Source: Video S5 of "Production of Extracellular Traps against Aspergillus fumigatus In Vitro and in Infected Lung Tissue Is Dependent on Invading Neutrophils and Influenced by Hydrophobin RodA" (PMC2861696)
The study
The authors examine how neutrophils respond to the fungus Aspergillus fumigatus, including release of extracellular DNA, in culture and in a mouse lung infection model using 2-photon microscopy of freshly prepared living lung slices.

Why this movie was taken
It is part of the description of neutrophil behaviour in infected tissue. A Lys-EGFP mouse, whose neutrophils are green, received swollen A. fumigatus conidia, stained with calcofluor white, into the trachea. About 7 h later (7-10 h in the general methods) the lung was filled with agarose, cut, and imaged in warm PBS at 37°C. Green: EGFP neutrophils. Light blue: fungal elements (calcofluor white). Darker blue: lung tissue (second harmonic signal from fibrillar matrix). Red: DNA stained with Sytox Orange, in nuclei or outside cells. Single panel, fixed focal depth, 400 frames; the printed clock runs from 0 to 33 min, so about 5 s per frame. Scale bar 20 µm.

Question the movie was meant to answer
How do neutrophils behave in infected lung tissue over time, and how, if at all, do they interact with the fungal elements?

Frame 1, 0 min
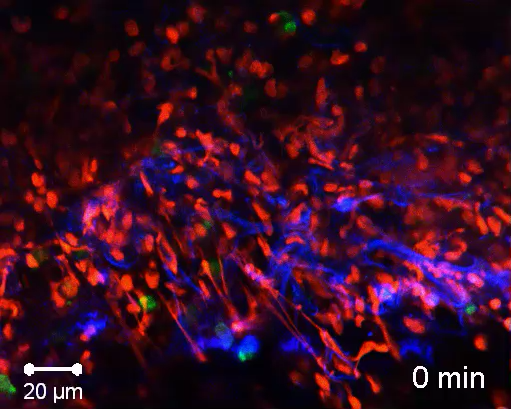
This is a living slice of infected mouse lung, where neutrophils that have left the blood meet inhaled *Aspergillus*. Swollen conidia have begun to germinate and expose cell-wall polysaccharides, which calcofluor binds. Neutrophils normally find such targets by chemotaxis, then engulf them, release oxidants and granule proteins, or expel chromatin as extracellular traps. The movie asks which of these behaviours appear in tissue, and whether the cells seek out and hold the fungus.

About 7 h into infection, only about ten EGFP neutrophils are distinct in this plane, mostly compact and scattered. One lies directly against a calcofluor-bright fungal clump at the edge of the dark open space, probably airspace or the cut margin; a paler cell beside it overlaps calcofluor signal, so it may already carry conidia or simply lie above them. Collagen, seen by second harmonic, forms a fibrous band, perhaps an airway or vessel wall. Sytox Orange usually enters only cells with leaky membranes, so its many stained nuclei suggest widespread damage, probably partly from slicing. Long DNA strands run from the tissue toward the open space; they could be neutrophil traps or chromatin pulled from injured cells. One frame cannot show which neutrophils are motile.

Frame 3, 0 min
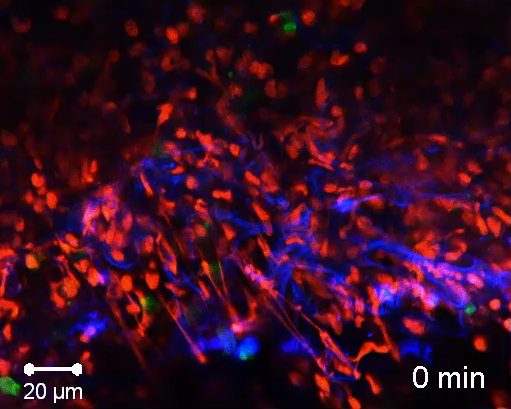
Some neutrophils are actively moving within a tissue framework that stays put. In the roughly 10 s covered here, DNA-stained nuclei, collagen and the DNA strands hold position, so the small neutrophil displacements are not slice drift. The paler neutrophil beside the fungal clump edges a micrometre or two toward the calcofluor-bright mass and changes outline, while the cell at the tissue margin on the far side of the scale bar slides further into the field. That pace suits crawling by actin-driven protrusion, although so short a track cannot establish chemotaxis.

The neutrophil capping the clump keeps its contact, but its visible EGFP area shrinks. It may be rearranging around the fungus or slipping out of the focal plane; the EGFP cell among the nearby DNA strands also dims, with the same ambiguity. The unchanged strands show no new DNA release, so they were already present when recording began.

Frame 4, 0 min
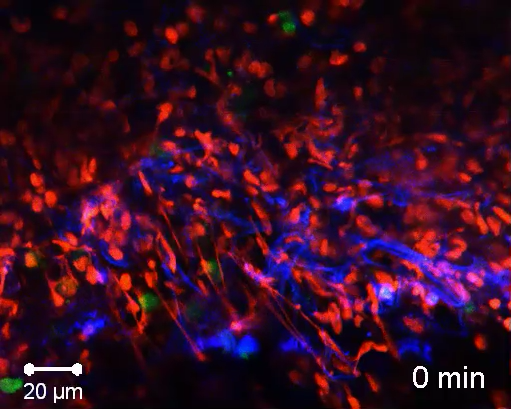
No neutrophil visibly travels over these few seconds. The clearest change is in the cell at the tissue margin near the scale bar, which goes from rounded to flatter and more elongated; this probably reflects cortical actin remodelling as it crawls. The neutrophil on the fungal clump still has an EGFP patch against the calcofluor-bright mass, but the EGFP overlapping the fungus has faded, so contact persists without evidence of engulfment.

Much of the remaining difference is probably a slight change in depth. Collagen loops and stained nuclei change outline together across the tissue, some fine DNA strands sharpen, and EGFP cells among the strands brighten while the one beside the collagen band dims. Sharper strands therefore do not indicate fresh chromatin release. This tempers my earlier claim that the framework stays put: it holds sideways, but not clearly in depth, so small changes in neutrophil outline or brightness are weak evidence of motility.

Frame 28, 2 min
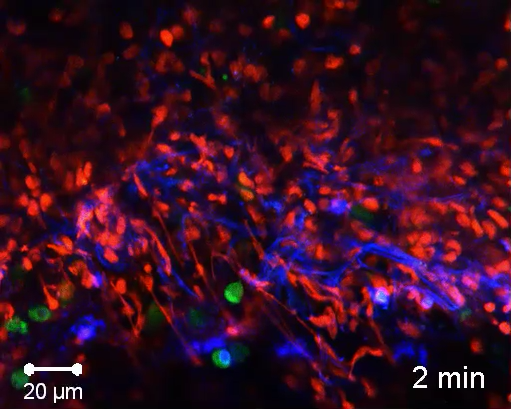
A neutrophil at the fungal clump now appears to be carrying fungal material. Within the first minute, its EGFP body brightens beside a calcofluor-ringed particle a few micrometres across, about the size of a swollen conidium. Cell and particle then shift together several micrometres away from the remaining clump. This strengthens the case for capture, revising my earlier "contact without evidence of engulfment". A single plane cannot separate a closed phagosome from firm surface attachment, and a depth change may have helped reveal the ring.

Other neutrophils are clearly motile. One, probably the cell first seen among the DNA strands, travels about 15 µm toward the open margin, far more than the roughly 2 µm sideways tissue drift, and ends rounded and bright. Its pace, several micrometres per minute, fits amoeboid crawling, and the strands do not hold it. Two more now lie near the tissue margin, one having stretched out on the way. The DNA strands are essentially unchanged, so capture here shows no accompanying chromatin release.

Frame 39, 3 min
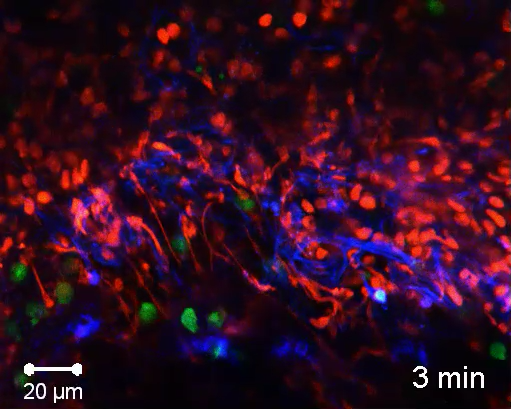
A neutrophil crawls in toward the fungal clump. The rounded, EGFP-bright cell noted last time becomes angular, then covers a further 10–12 µm in under a minute, well beyond the roughly 1–2 µm tissue shift, and ends about 10 µm from the calcofluor-bright mass. That is typical amoeboid speed, with the shape change fitting actin-driven polarisation. Its course suggests attraction to the fungus or to signals from neutrophils already there, but one track could be chance.

Two other neutrophils brighten nearby with little sideways travel, and others appear at the tissue margins. Some may be arriving, but collagen loops open while DNA strands fade together, so a depth change probably brings many into view. That fading therefore does not show strand breakdown.

The particle-bearing neutrophil loses its distinct outline, and its calcofluor signal again merges with the clump. My earlier inference of transport away from the clump is weaker: contact persists, but uptake remains unproven.

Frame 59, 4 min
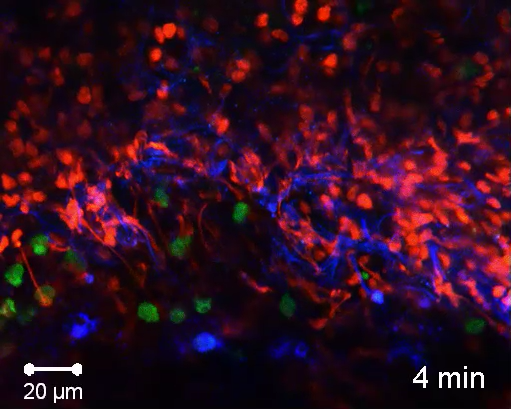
Neutrophils keep crawling, but not all toward fungus. One leaves the collagen band and travels about 15 µm into the open space in roughly 1.5 min, stretching and then becoming compact. Another covers a similar distance the opposite way, from the open space toward the tissue margin. Both far exceed the 1–2 µm tissue drift. Such divergent paths suit amoeboid scanning by an actin-driven front, probably with several competing cues.

At the fungal clump, the neutrophil I had described as approaching briefly extends, almost touches its neighbour, then both withdraw about 5–7 µm. This weakens my suggestion that it was attracted to the fungus. EGFP no longer overlaps the calcofluor-bright mass, so the contacting cell has detached or left the plane; any hold on the fungus may be brief.

Collagen and nuclei again change with depth, which probably brings some neutrophils into view. No new DNA strand extends from any EGFP cell.

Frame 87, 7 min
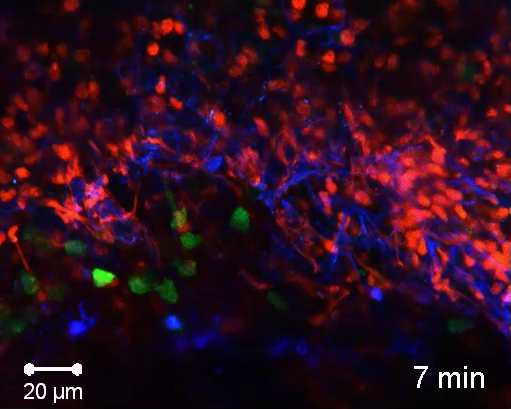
A piece of fungus comes away from the clump. The calcofluor-bright mass, so far one body, splits: a compact part about 6 µm across separates and travels roughly 7 µm relative to the tissue in just over a minute, while the rest stays put. One of two touching neutrophils lies against this part for some 15 s as it separates, then crawls inward ahead of it, and the pair parts with a thin EGFP bridge between them. Contact may have loosened the piece, but no EGFP encloses it as it moves. Its smooth course, unlike a change of depth, suggests that a cell outside the plane is pulling it. Another neutrophil crawls about 15 µm from the clump toward the tissue, so many contacts are brief.

A neutrophil beneath the collagen band stretches and crawls about 9 µm onto DNA already present, leaving a thin EGFP tail, probably a trailing uropod still adhering. The overlap with Sytox Orange could be contact, superposition or early membrane leakage; it is not evidence of trap release.

Another neutrophil brightens sharply with almost no sideways travel while its neighbours do not, so it probably climbed into plane. The small fungal particle beside it disappears, but was already fading, so uptake remains unproven.

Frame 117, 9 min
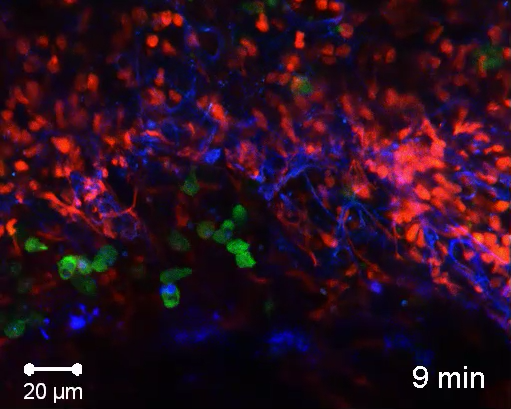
The detached piece of fungus keeps travelling, and a carrier now comes into view around it. The calcofluor-bright body first moves about 7 µm further inward in a minute with little EGFP beside it, while the mass it came from stays put. Then, within about 15 s, an EGFP-bright neutrophil appears around most of its outline, after which the two shift only a few micrometres together. Travel before the rim is visible supports my guess of a carrier outside the plane, rather than a capture that starts here. By the end the fungus sits at one pole, so uptake may be partial, or the plane may cut the cell obliquely. The dark cavity in its EGFP is probably a vacuole or phagosome. In a cluster to one side, another neutrophil also overlaps calcofluor signal.

Elsewhere, about five neutrophils gather into a touching chain, perhaps through signals between neutrophils.

The neutrophil lying on DNA backs off about 15 µm toward the collagen, leaving the stained DNA behind. That favours contact or superposition over membrane leakage. No neutrophil visibly extrudes DNA.

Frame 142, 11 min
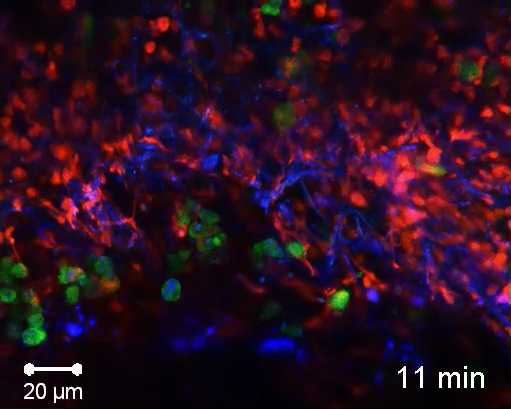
Uptake of the fungus now looks nearly complete. The carrier has almost stopped travelling, and the calcofluor-bright body that sat at one pole now lies inside a largely continuous EGFP rim, while the neighbouring neutrophil stretches and crawls away. This makes the "partial uptake" reading less likely and fits phagocytosis, though one plane cannot prove a sealed phagosome or show killing.

The neutrophil chain proves transient: it strings out, then splits, with most cells clustering toward the tissue and two near a DNA strand, beside a newly visible neutrophil. Another brightens near a small fungal particle, rounds up and ends slightly farther from it, so proximity does not guarantee capture. More neutrophils gather beside the fungal clump without covering it.

An elongated EGFP cell emerges within the dense DNA, and several clustered cells overlap Sytox Orange; superposition or membrane leakage could explain both. Collagen loops and DNA fade together, implying a depth shift that probably adds some cells. No neutrophil visibly releases strands.

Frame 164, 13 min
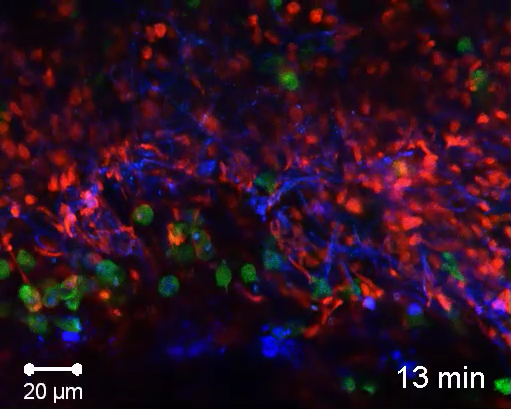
Neutrophils are sampling fungus with mixed outcomes: one keeps its cargo while others touch and move on. The carrier barely travels for nearly 2 min, its calcofluor-bright body still inside the EGFP rim, so retention supports uptake. The bright neutrophil near the small fungal particle reaches toward it, then retracts and withdraws about 9 µm among existing DNA strands. A second, slender cell then borders the particle, which stays put. At the fungal clump, a neutrophil now lies directly against the calcofluor-bright mass.

Neutrophils also crawl through DNA-rich tissue. One stretches and moves about 10 µm inward, while the EGFP cell in the dense DNA shifts about 12 µm. That movement favours superposition over membrane leakage for this cell, weakening one of my earlier alternatives.

The cluster sheds at least one cell into the open space. Within it, a compact Sytox-bright body now overlaps EGFP, perhaps a dying neutrophil, an engulfed nucleus or superposition. No strand extends from it, so this is not evidence of a trap.

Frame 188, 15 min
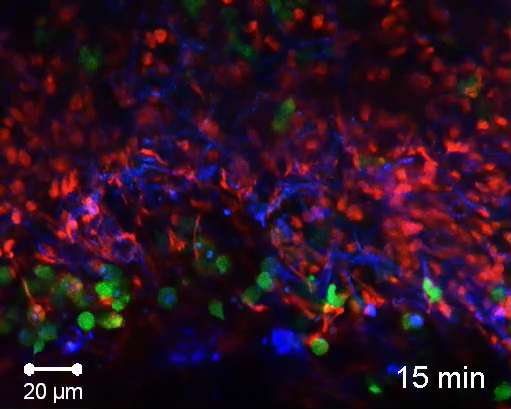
A second neutrophil now takes hold of fungus. Dim and beside a calcofluor-bright body about 5 µm across, it presses against one side, then spreads an EGFP rim around most of it within about a minute. By the end the EGFP lies mainly on one side again, still in contact. The body hardly moves relative to its fungal neighbour, which stays uncovered. This order, contact then wrapping, fits actin-driven phagocytosis of a swollen conidium or small aggregate, but closure is not shown.

In the large cluster, by contrast, a neutrophil overlaps another fungal mass for about a minute, then separates from it. A third cell crawls about 14 µm through the open space and stops beside the fungal clump and a DNA strand tip, perhaps drawn by either.

Other neutrophils flash into the collagen loop and vanish, probably crossing the plane. One stretches against existing DNA. The Sytox-bright body in the smaller group loses its EGFP overlap, favouring superposition, though a dying cell could leak EGFP. A thin DNA strand appears nearby, but a depth change could have revealed it; no cell is seen releasing it.

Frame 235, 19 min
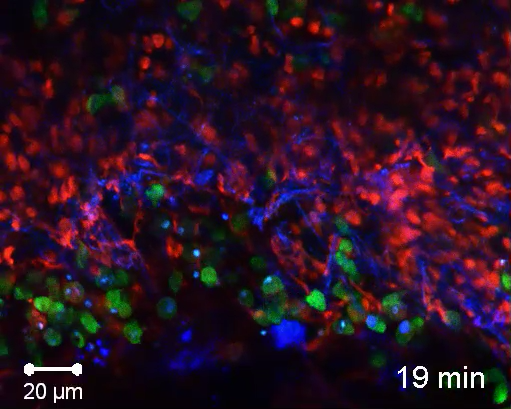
Neutrophils are now taking up the fungus piecemeal. The calcofluor-bright body left uncovered last time, beside a DNA strand, gains a bright EGFP cell against it; within about a minute that cell rims it, and both shift about 5 µm together. By the end the fungus again sits at one pole, so the rim may be incomplete or the plane cuts the cell obliquely. The neighbour that engulfed its cargo earlier still holds it, now touched by another neutrophil. Several other EGFP cells nearby show calcofluor-bright spots, probably smaller ingested pieces, though superposition is possible. The large clump stays uncovered, perhaps too big to engulf.

Other neutrophils file about 15 µm up a collagen fibre, stretching alongside it, which suggests contact guidance. More neutrophils and small bare particles appear, partly through a depth change that reshapes the collagen.

Several DNA strands present earlier fade, probably for the same reason. One EGFP cell overlaps the strand beside the clump and later appears clear of it, favouring superposition; no neutrophil is seen releasing DNA.

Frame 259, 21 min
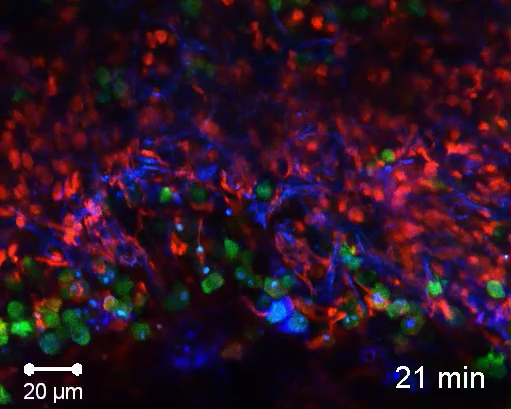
Neutrophils are now engaging the large fungal clump itself. An EGFP cell overlaps its edge about 40 s in. Over the next minute the solid calcofluor-bright mass gives way to two rounded bodies about 10 µm across, each with EGFP overlapping the calcofluor, and one ends several micrometres nearer the tissue. Neutrophils have probably engulfed or spread over separate aggregates, so my suggestion that the clump was too big to engulf looks too strong, although superposition could mimic uptake.

Another neutrophil crawls about 14 µm in roughly a minute and joins a cell already holding fungus, perhaps following signals from it. Nearby carriers keep their cargo. One carrier first rims the fungus that sat at its pole, then shifts about 10 µm inward while its EGFP fades and Sytox Orange overlaps it. That could be membrane failure after uptake, or the cell sinking behind existing DNA. Strands sharpen nearby and beside the clump, but none is seen leaving a neutrophil, so a depth change remains the simpler explanation.

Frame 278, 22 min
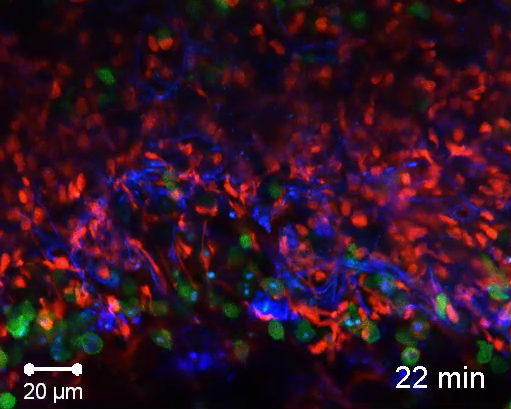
A neutrophil comes off the large fungal clump with what looks like a single conidium, while most of the mass stays behind. The EGFP overlapping its two calcofluor-bright bodies fades, and within about a minute one body resolves into a rounded neutrophil just clear of the mass, with a calcofluor spot 2–3 µm across inside its EGFP profile. The spot dims by the end but is still visible. My reading that separate 10 µm aggregates were engulfed now looks too strong; spreading over the surface, then leaving with a fragment, fits better. A second neutrophil appears below the clump and ends rounded beside it, without obvious cargo.

The neutrophil above the clump also keeps its small calcofluor-bright spot, and the carrier near the open margin keeps its central body. Target size therefore probably limits uptake, since small pieces fit inside a cell and large aggregates do not.

Collagen bundles and DNA strands sharpen together, implying another depth change. No strand is seen leaving a neutrophil, including those that detach from the clump.

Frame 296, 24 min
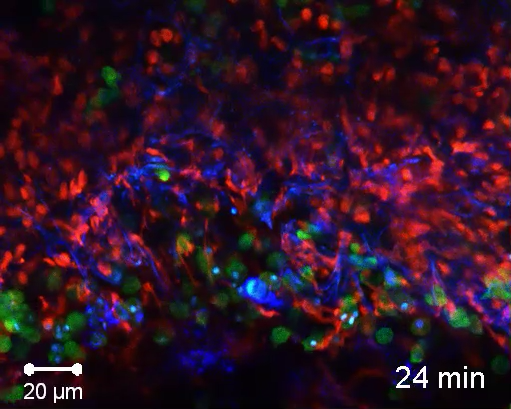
Neutrophils are holding on to small fungal particles while they keep crawling. The cell that came off the clump still has its particle: the calcofluor-bright spot sharpens inside its EGFP body within about 20 s, then spot and cell shift about 4 µm together to the end of a DNA strand. Moving together favours ingestion over chance overlap. The other neutrophil below the clump, whose interior shows no calcofluor signal, wanders nearby and remains empty. The open-margin carrier keeps its central body, and several spots persist in the EGFP cell among the DNA strands. That cell's EGFP shrinks and its spots overlap Sytox Orange, which could mean membrane failure or existing DNA in front of it.

The large clump remains mostly uncovered, supporting a size limit on uptake. A paler, rounded part emerges and its visible outline shifts several micrometres toward the tissue, through a depth change or perhaps nudging by neighbouring cells.

Other neutrophils stretch and brighten inside the collagen loop, probably crossing the plane. No neutrophil is seen extruding DNA, even those touching strands.

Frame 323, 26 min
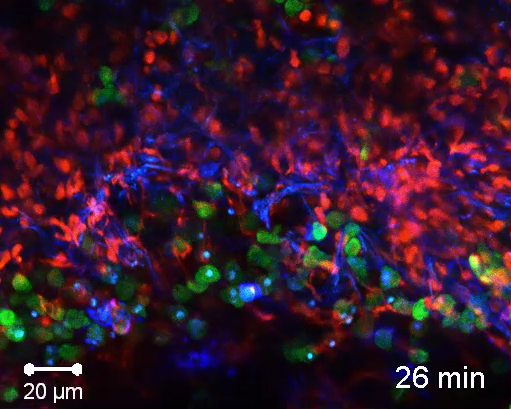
Neutrophils are still converging on the fungus-rich margin, and loaded ones bring their cargo with them. One comes into view below the large clump with a central calcofluor-bright spot, crawls about 8 µm with the spot inside it, and joins another carrier beside the clump. Retention with transport is clear; what drew it there is not. At the DNA strand end, the neighbour without cargo stretches across and presses against the cell holding the conidium-sized particle. Their EGFP merges, so which cell holds it is uncertain for now.

Another neutrophil crawls out of the DNA-rich tissue along a curved path of about 24 µm in just under 2 min, among stained nuclei that hold position, and joins cells near the collagen fibres. That suggests chemotaxis, though one track is not proof. A small group at the collagen loop breaks up, one member stretching about 10 µm away.

A rounded, roughly 6 µm calcofluor-bright part of the clump now overlaps Sytox Orange, perhaps through adhering DNA, fungal damage or superposition. The clump looks smaller, but the collagen arch sharpens too, so depth may explain this as well as removal. No neutrophil is seen extruding chromatin.

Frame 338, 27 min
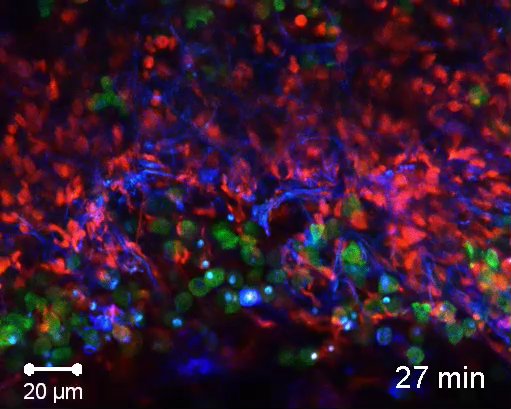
Neutrophils keep arriving from the tissue at the fungus-rich margin. A second one crawls out of the DNA-rich tissue, covering about 20 µm in little more than a minute toward the same collagen fibres as the cell in my last note, while nearby stained nuclei barely move. Its EGFP dims and its outline lengthens, as if it squeezes through gaps and partly leaves the plane. Two similar tracks strengthen the case for a shared attractant, from fungus or from neutrophils already there, although an open path through the matrix could also funnel them. At the fibres, two stacked EGFP cells close up into one broad profile, probably overlapping.

Another neutrophil stretches out of a dense EGFP- and Sytox-positive cluster, its front free of Sytox Orange and its rear overlapping it, then largely fades as a neighbour appears. That favours crawling past stained material over chromatin release.

The two neutrophils pressed together at the DNA strand end part again, and one keeps the particle within a dim EGFP rim. The particle's Sytox signal roughly triples in about 80 s while most other particles show no such rise. The conidium may be losing membrane integrity, or DNA may be sticking to it or lying in line with it. Other carriers hold their cargo; no neutrophil visibly extrudes DNA.

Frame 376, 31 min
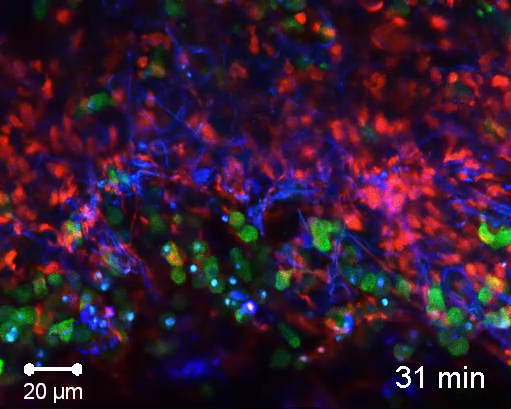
Neutrophils crawl over exposed DNA and go on holding small fungal particles. One moves onto a compact Sytox-bright body below the DNA strands within about a minute; the two signals then overlap for some 2 min while the body stays fixed relative to the tissue. By the end EGFP profiles lie above and below it, the upper one carrying a calcofluor-bright spot. This could be attempted clearance of a dead cell, a dying neutrophil or superposition; no strand is extruded from it.

Another neutrophil overlaps a thin DNA strand, then crawls about 13 µm in roughly a minute to the collagen band and lingers there, leaving the strand intact. The strand therefore neither traps it nor is visibly drawn out of it.

Not all cargo stays enclosed. The Sytox-positive particle at the strand end loses its EGFP rim and is left without a clear cell around it, the nearest distinct neutrophil about 8 µm away. Its carrier may have released it, died or moved out of plane; a depth jump at the same moment makes the last likely. A side aggregate resolves into a row of conidium-sized spots, then looks solid again. That reversal fits a depth change better than dismantling, and warns against reading the other clump's shrinkage as removal.

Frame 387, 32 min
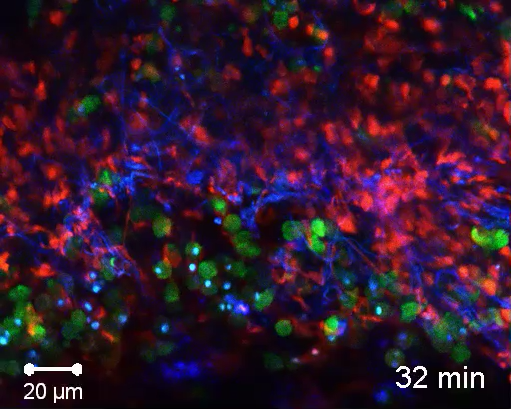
Neutrophils gather around DNA already in the tissue, and one carries its particle straight over a stained body. In the cluster near the scale bar, two crawl about 5–7 µm from opposite sides onto the ends of a Sytox-bright streak within about 15–20 s, then stay overlapping it. The streak was there before they came, so they did not extrude it; they may be probing debris or a dead cell, or lying over it.

The particle-carrying neutrophil above the fixed Sytox-bright body crawls across it in under a minute, its calcofluor-bright spot moving about 8 µm with it, and ends beside the body, which stays stained but is now almost free of EGFP. The overlap in my last note was therefore probably a living cell passing over stained material, not a neutrophil leaking or releasing DNA.

By the open margin, a neutrophil appears against a small calcofluor-bright mass beside DNA strands and keeps contact to the end without covering it. That suggests attempted uptake, though the cell may have come up from another depth.

The broad EGFP profile by the collagen band resolves into three neutrophils. The side aggregate again breaks into conidium-sized spots, consistent with a depth change. No cell visibly releases DNA.

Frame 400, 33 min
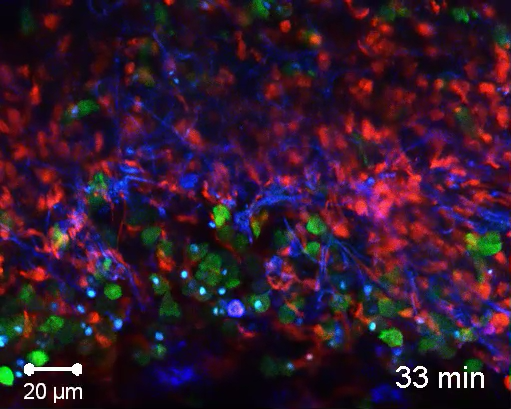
Neutrophils visit DNA and leave it behind. In the cluster near the scale bar, an EGFP cell overlapping the Sytox-bright streak pulls clear within about 15 s, then crawls until it lies roughly 10 µm away. The streak neither stretches nor follows, which favours probing or superposition over trap release. Another neutrophil appears over a DNA-rich body nearby, perhaps from another depth, as probably do two bright cells by the scale bar that hardly travel.

Beside the collagen arch, a neutrophil brightens against a small calcofluor-bright particle and keeps contact without enclosing it. Several others close into a touching group among such particles. By contrast, the neutrophil at the open-margin mass fades within about 20 s, so that contact was brief or left the plane.

One rounded calcofluor-bright body overlaps Sytox Orange, but adhering DNA, fungal damage and superposition remain possible. The recording ends with neutrophils motile and sampling fungus, with several apparent phagocytic carriers but no visible DNA extrusion.

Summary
Neutrophils in this infected lung slice crawl like amoebae, accumulate where the fungus lies, and take up and move small fungal pieces. At 0 min only about ten EGFP cells are distinct. They then crawl at roughly 5–20 µm per minute along divergent paths, often touching fungus briefly and leaving (4–7 min). Between about 6 and 9 min a 6 µm calcofluor-bright piece separates from a clump and travels inward; only then does an EGFP cell appear around it, and that cell still holds it at 19 min. Around 15 min a second cell wraps much of another body, and at 22–24 min a neutrophil leaves the large clump with a conidium-sized particle. EGFP signal grows from about 2% of the field to 5% by 16 min and 12% by 26 min, then levels off. Two cells crawl 20 µm or more out of DNA-rich tissue toward the fungus-rich margin (24–27 min), suggesting a shared attractant. DNA strands are present from the start, and neutrophils cross or touch stained DNA without visibly extruding any. Repeated depth shifts inflate or hide some of these changes, so these figures may overstate recruitment.

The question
The movie answers this partly. It shows clearly that many neutrophils are motile and interact with fungus repeatedly: they approach, touch, leave, or hold and carry it. The best evidence of uptake is cargo that moves and stays with its cell: the piece taken from a clump at 6–9 min, the particle carried off the large clump at 22–24 min, and the carrier that brings its spot to other loaded cells at 25–26 min. Late in the movie about a third of the small calcofluor-bright particles have EGFP around more than half of their outline. A single plane cannot prove closed phagosomes. Accumulation is plain, but how much is recruitment is uncertain. Killing is not measured, and the source of the DNA is unresolved; failing to see its release does not exclude earlier or out-of-plane traps.

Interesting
1. Uptake may be limited by target size. Neutrophils rim or carry pieces of about 2–6 µm, but mostly only touch larger clumps. Moderately sure; in other work targets too large to engulf lead neutrophils to release traps or swarm (PMC12256248). Test by giving conidia, clumps and hyphae of known size, with z-stacks and a marker of phagosome closure.

2. Neutrophils may dismantle and redistribute fungus. One piece leaves a clump and is carried off, another cell departs with a particle, and distinct small particles rise from a handful before 15 min to around fifty by 26 min. Fairly sure of the two removals, unsure that they explain the rise, because one aggregate reversibly resolved into conidium-sized spots as depth changed. One carried particle gains Sytox signal at about 27 min, which might mean fungal damage or only attached or overlying DNA. Test by volumetric tracking of pre-labelled conidia, with and without neutrophils, using a viability reporter.

3. Neutrophils gather although the excised slice has no circulation, so recruits must come from cells already in the slice. They form touching groups and join loaded cells, perhaps through swarm signals such as LTB4, which organises neutrophil clusters in damaged tissue (PMC7372224), or by following open matrix paths. Moderately sure of gathering, unsure of cause. Test with LTB4-receptor blockade, uninfected slices and three-dimensional tracking.

